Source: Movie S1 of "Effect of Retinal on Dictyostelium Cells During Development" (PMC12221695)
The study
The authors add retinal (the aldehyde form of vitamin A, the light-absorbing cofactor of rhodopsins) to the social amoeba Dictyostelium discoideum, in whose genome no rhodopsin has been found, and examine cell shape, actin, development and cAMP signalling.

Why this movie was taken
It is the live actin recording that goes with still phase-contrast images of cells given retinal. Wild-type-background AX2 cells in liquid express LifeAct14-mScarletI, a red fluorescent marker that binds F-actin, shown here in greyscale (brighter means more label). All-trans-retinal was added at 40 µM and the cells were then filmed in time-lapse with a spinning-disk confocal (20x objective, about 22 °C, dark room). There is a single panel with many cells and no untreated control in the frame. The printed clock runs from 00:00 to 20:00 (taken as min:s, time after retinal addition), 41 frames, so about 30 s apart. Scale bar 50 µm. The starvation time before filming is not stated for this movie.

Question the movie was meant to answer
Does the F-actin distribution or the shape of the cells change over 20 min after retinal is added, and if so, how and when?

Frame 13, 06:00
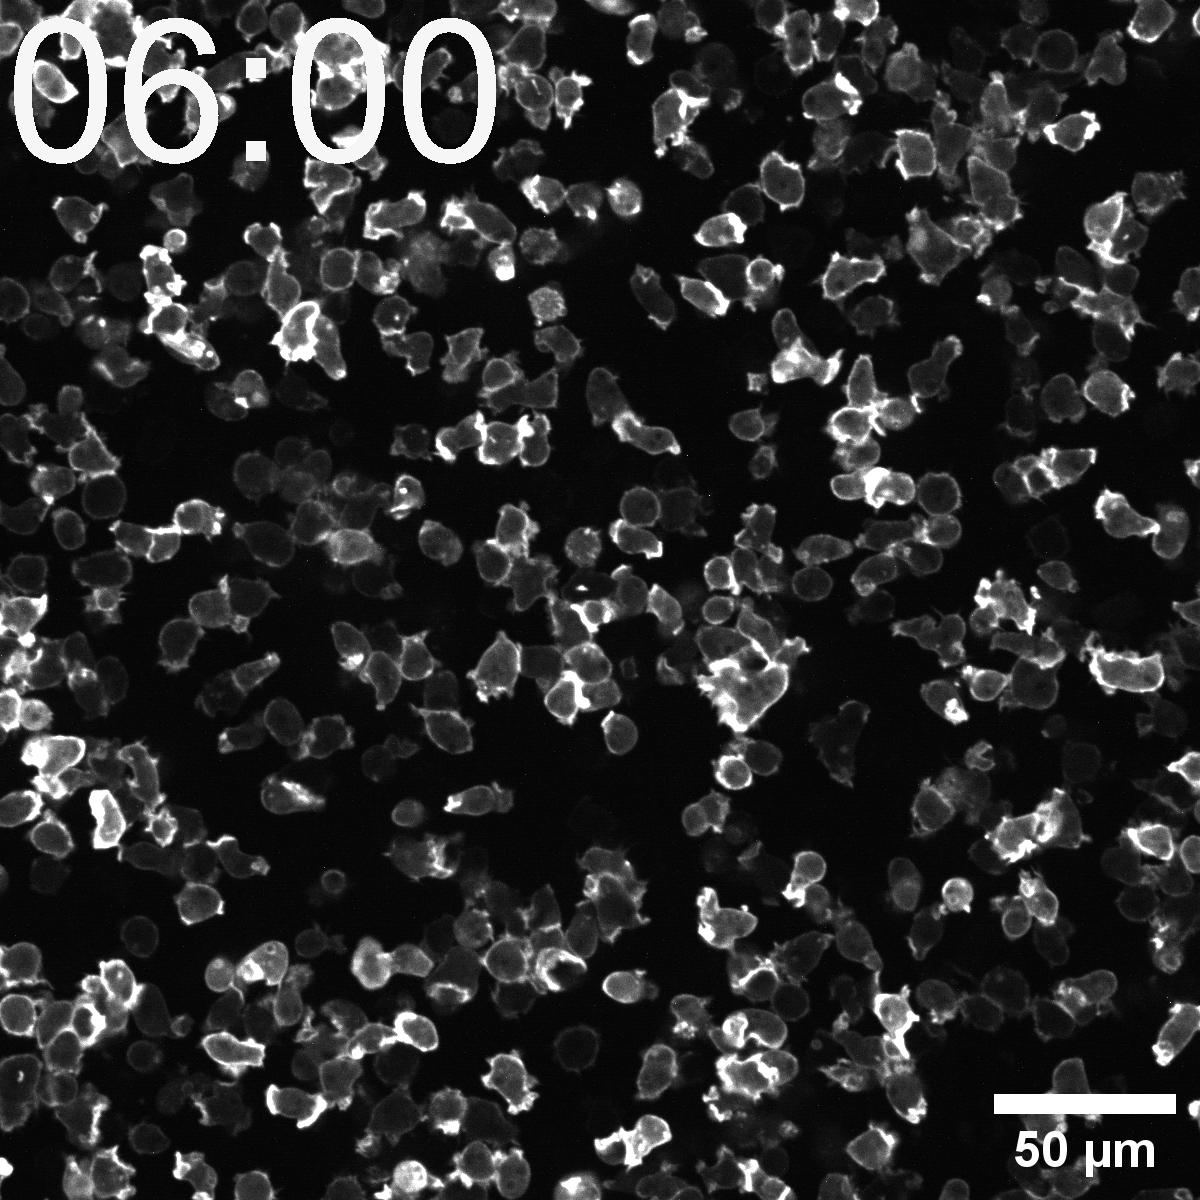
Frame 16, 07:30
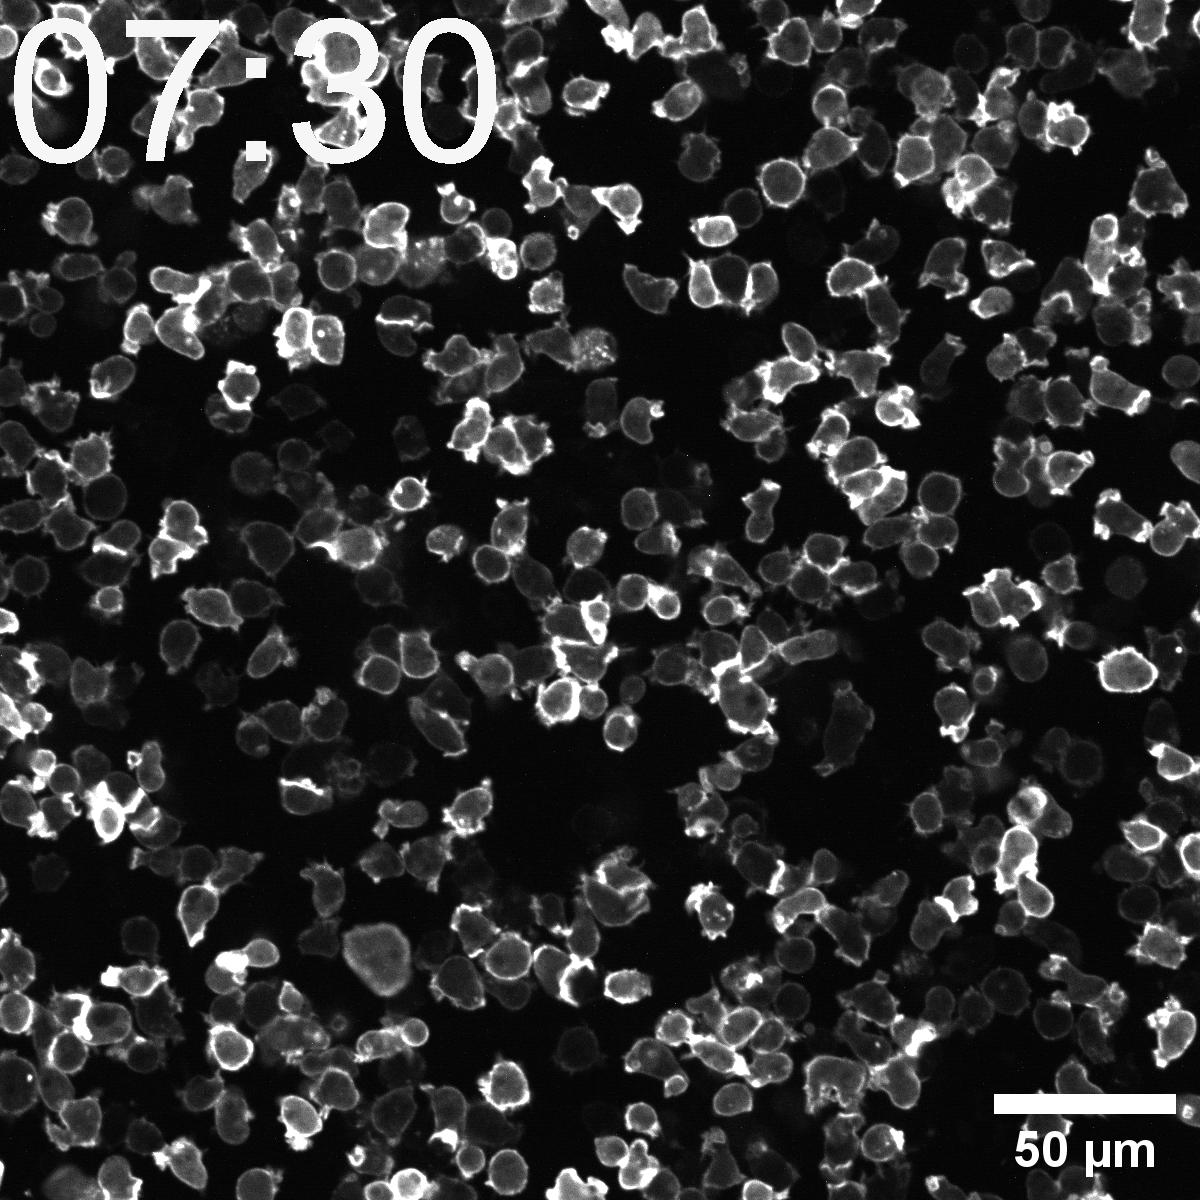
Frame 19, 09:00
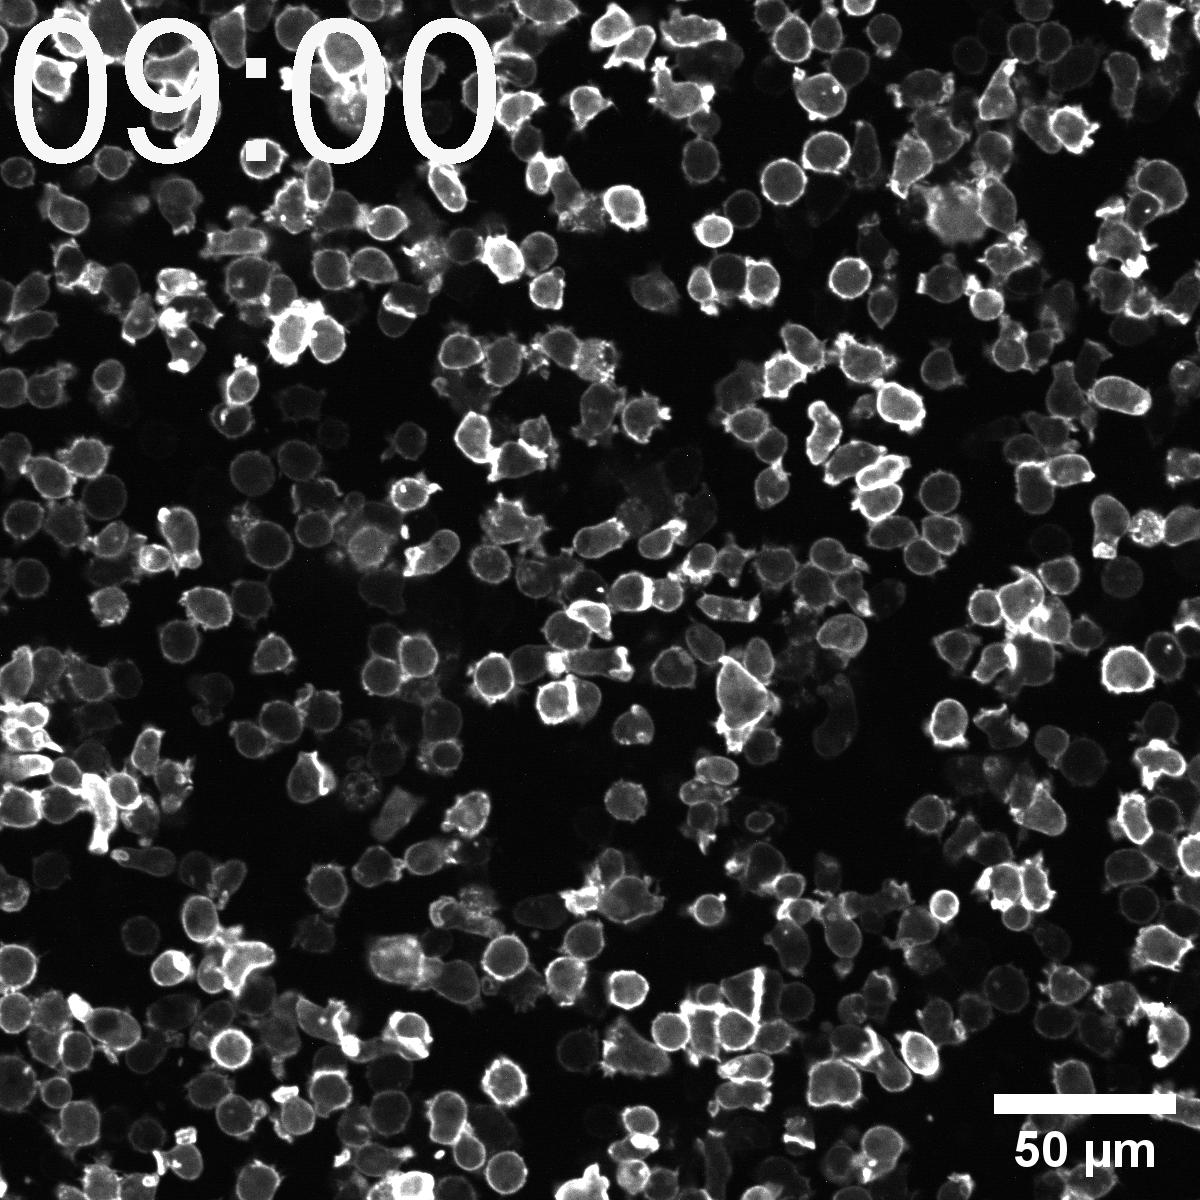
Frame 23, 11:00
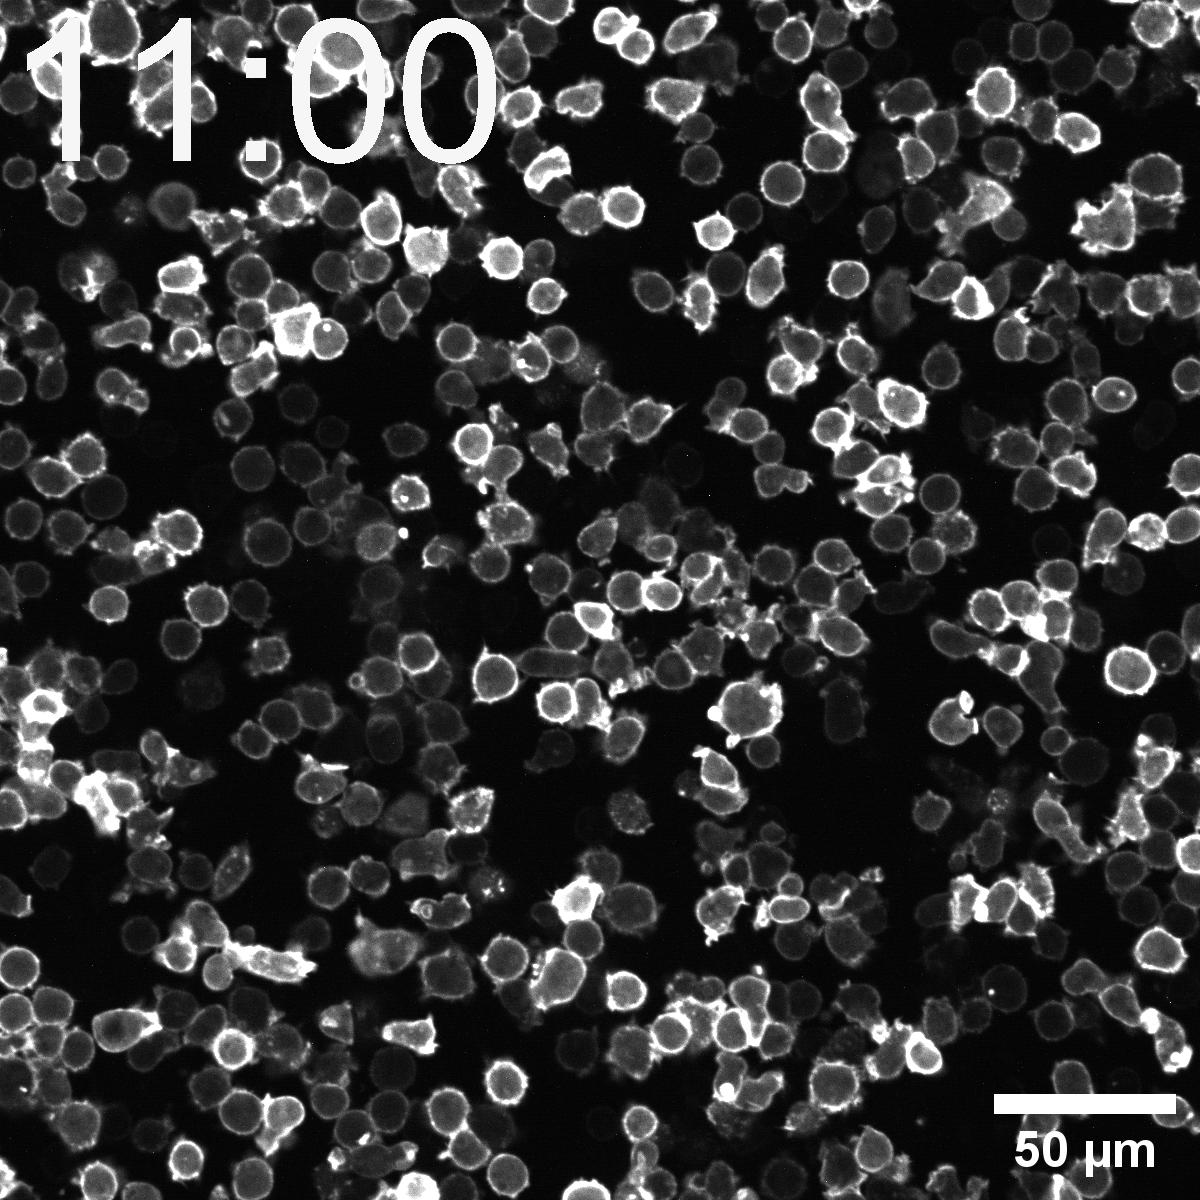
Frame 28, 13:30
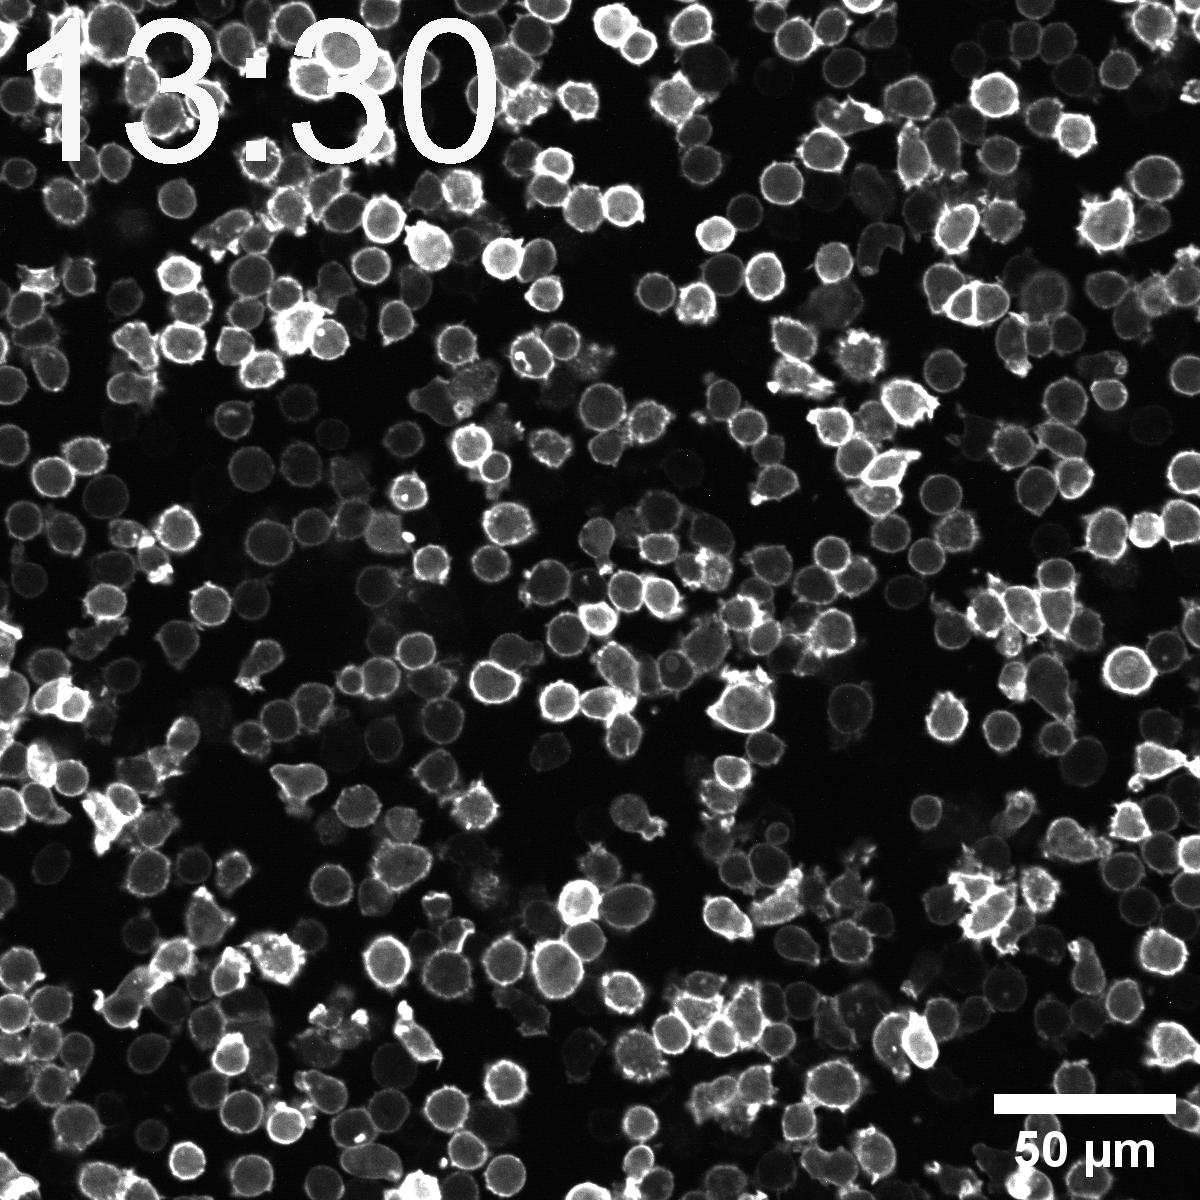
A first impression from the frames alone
One cell keeps a single straight F-actin plate on one side for minutes without advancing, then remodels it through a fork and ring and becomes a smooth sphere. Seen: from 05:30 a dense, nearly straight F-actin band occupies one side of the cell. Through about 09:30 it changes angle but stays a single site. It becomes smaller and pointed by 11:00, a ruffled edge by 12:00, a fork at 12:30, a small ring at 13:00, and is gone by 13:30. The cell is a smooth, even-rimmed sphere by 16:00 and stays so to the end. In other cells dense patches turned over within about a minute. Inference: polarity can persist while movement is stalled, perhaps as a frustrated phagocytic plate against the dim neighbour or a macropinocytic cup that fails to close. Losing that one site may be what lets the cell become quiescent.

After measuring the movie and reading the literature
Long-lived actin plate sits against a hidden neighbour
In one retinal-treated amoeba a dense sheet of actin lasted five to seven minutes while lying against a neighbouring cell so faint that it is nearly invisible at normal brightness, and the fork and ring seen afterwards formed at a different place on the cell; whether the neighbour caused the sheet to last is not shown.

What cannot be settled comes first. There is one clear example, one focal plane, a frame every 30 s and no untreated control, so neither a role for retinal nor the nature of the structure can be tested. And the population measurement does not support contact as the reason the plate lasts: patches of eight or more frames are no more consistently found between cells than on free edges (12/1433 v 8/776, 20/1357 v 7/647 and 15/1158 v 8/530 at three thresholds), and mean lives differ by at most about a tenth. A second cell kept a front for about six minutes with no visible neighbour at it for part of that time.

What is seen: a bright amoeba carries one dense, nearly straight F-actin plate in 11 of 11 frames from 05:00 to 10:00, with a shrinking remnant to 11:30. Its tracked life is 10 to 14 frames depending on threshold, against a mean of two. It looks alone, but raised gain reveals a large, very faint cell along the plate. The signal well beyond the plate is mostly 11-15 grey levels, against mostly 6-8 beyond clean free patches of the same cell. This is not the spotted neighbour first described. Over those 11 frames the plate's angle follows the faint cell to about 10 degrees on average; the remnant in the next frame no longer does.

The cell's centre shifts about 15 um, but partly by the two cells turning about each other, and it is almost still at 06:30-08:00, so 'without advancing' is partly right. The ending was misread: while a remnant stays on the contact side, a separate ruffle appears roughly 100 degrees away, and the fork and ring belong there. They resemble a small cup, untested without fluid dye. Protrusions go on for about three minutes before rounding, so losing the plate is not shown to permit quiescence. The round cell later lies against the same neighbour without a plate, but early contact in frames 8-10 raised none either.

The best reading is a front located on a cell contact. The nearest opened precedent is the PIP3 patch ringed by SCAR at head-to-tail contacts in streams; stalled phagocytic cups last about four minutes, macropinocytic cups 30-130 s, and Rac1 domains can persist for minutes unaided. What remains new is a single instance under retinal. The paper reports only loss of pseudopodia and rounding; its Figure 2 field probably excludes this cell.

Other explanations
(a) Self-sustained polarity next to a bystander: about 35%. For: the second long front (1 further cell), no excess of long patches at contacts, and Rac1 domains that persist or rotate for minutes without any partner. Against: plate angle follows the neighbour (11 frames), loss on separation; but a plate could equally steer the pair.
(b) Frustrated phagocytosis versus contact following: not separable in one channel and one plane. Clear joint movement is limited to frames 17-21.
(c) Macropinocytic cup that fails to close, as the plate: about 10%. Reported PIP3 cup domains last 30-130 s against 5-7 min here; failed cups are known. For the later fork and ring, a small cup closing or collapsing is about 65%, from shape alone.
(d) Plate belongs to the dim neighbour, or overlap: under 5%; the plate is continuous with the bright rim and the neighbour is far dimmer.
(e) Chain of patches shorter than 30 s: cannot be excluded; the site is occupied in every frame 11-24.
(f) Retinal prolongs patches: no change seen with start time (mean 2.06, 1.90, 2.10 frames) and no control.
(g) Losing the site makes the cell quiescent: not supported. Protrusions continue to about frame 30, some 3 min after loss, while by eye many other cells round too.
Ranges overlap because (a) and contact location are not exclusive.

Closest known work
NEAREST: PMC5154761 (passages opened). Streaming Dictyostelium form an anterior PIP3 contact patch ringed by SCAR; their example is a strong expresser between two weak ones. Same: a bright cell holds a front domain on a dim neighbour. Differs: aggregation streams, other reporters, no retinal.
PMC3022777 (passages opened): F-actin cups stall about 4 min and release particles that cannot be enclosed. Same: minutes-long actin then release. Differs: yeast target.
PMC7213982 (passages opened): contact following locomotion. Same: contact-linked movement. Differs: no actin plate in the passages read.
PMC11658709 (passages opened): Rac1 domains stationary or rotating for minutes; supports rival (a).
PMC7614961 (passages opened): cups last 30-130 s, may close or fail.
PMC2851664: listed only.
LEFT AS NEW: one instance of such a contact-located plate in a cell being rounded by retinal, and its loss before rounding. No mechanism. Searches found nothing on this.

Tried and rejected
First candidate cell at about (317,875) lacked a plate. Automatic body tracking slipped to neighbours from about frame 20, so cell and neighbour centres were placed by hand. A first patch tracker counted whole rims and was replaced by one for thin patches at three thresholds; it still includes static rims and its contact class does not single out dim neighbours. The claim that contact prolongs patches was tested and not supported for long patches. The claim in my first draft that the pair moved 15 um together was narrowed: frames 11-17 are mostly mutual turning. The claim of longest track was narrowed to one threshold.

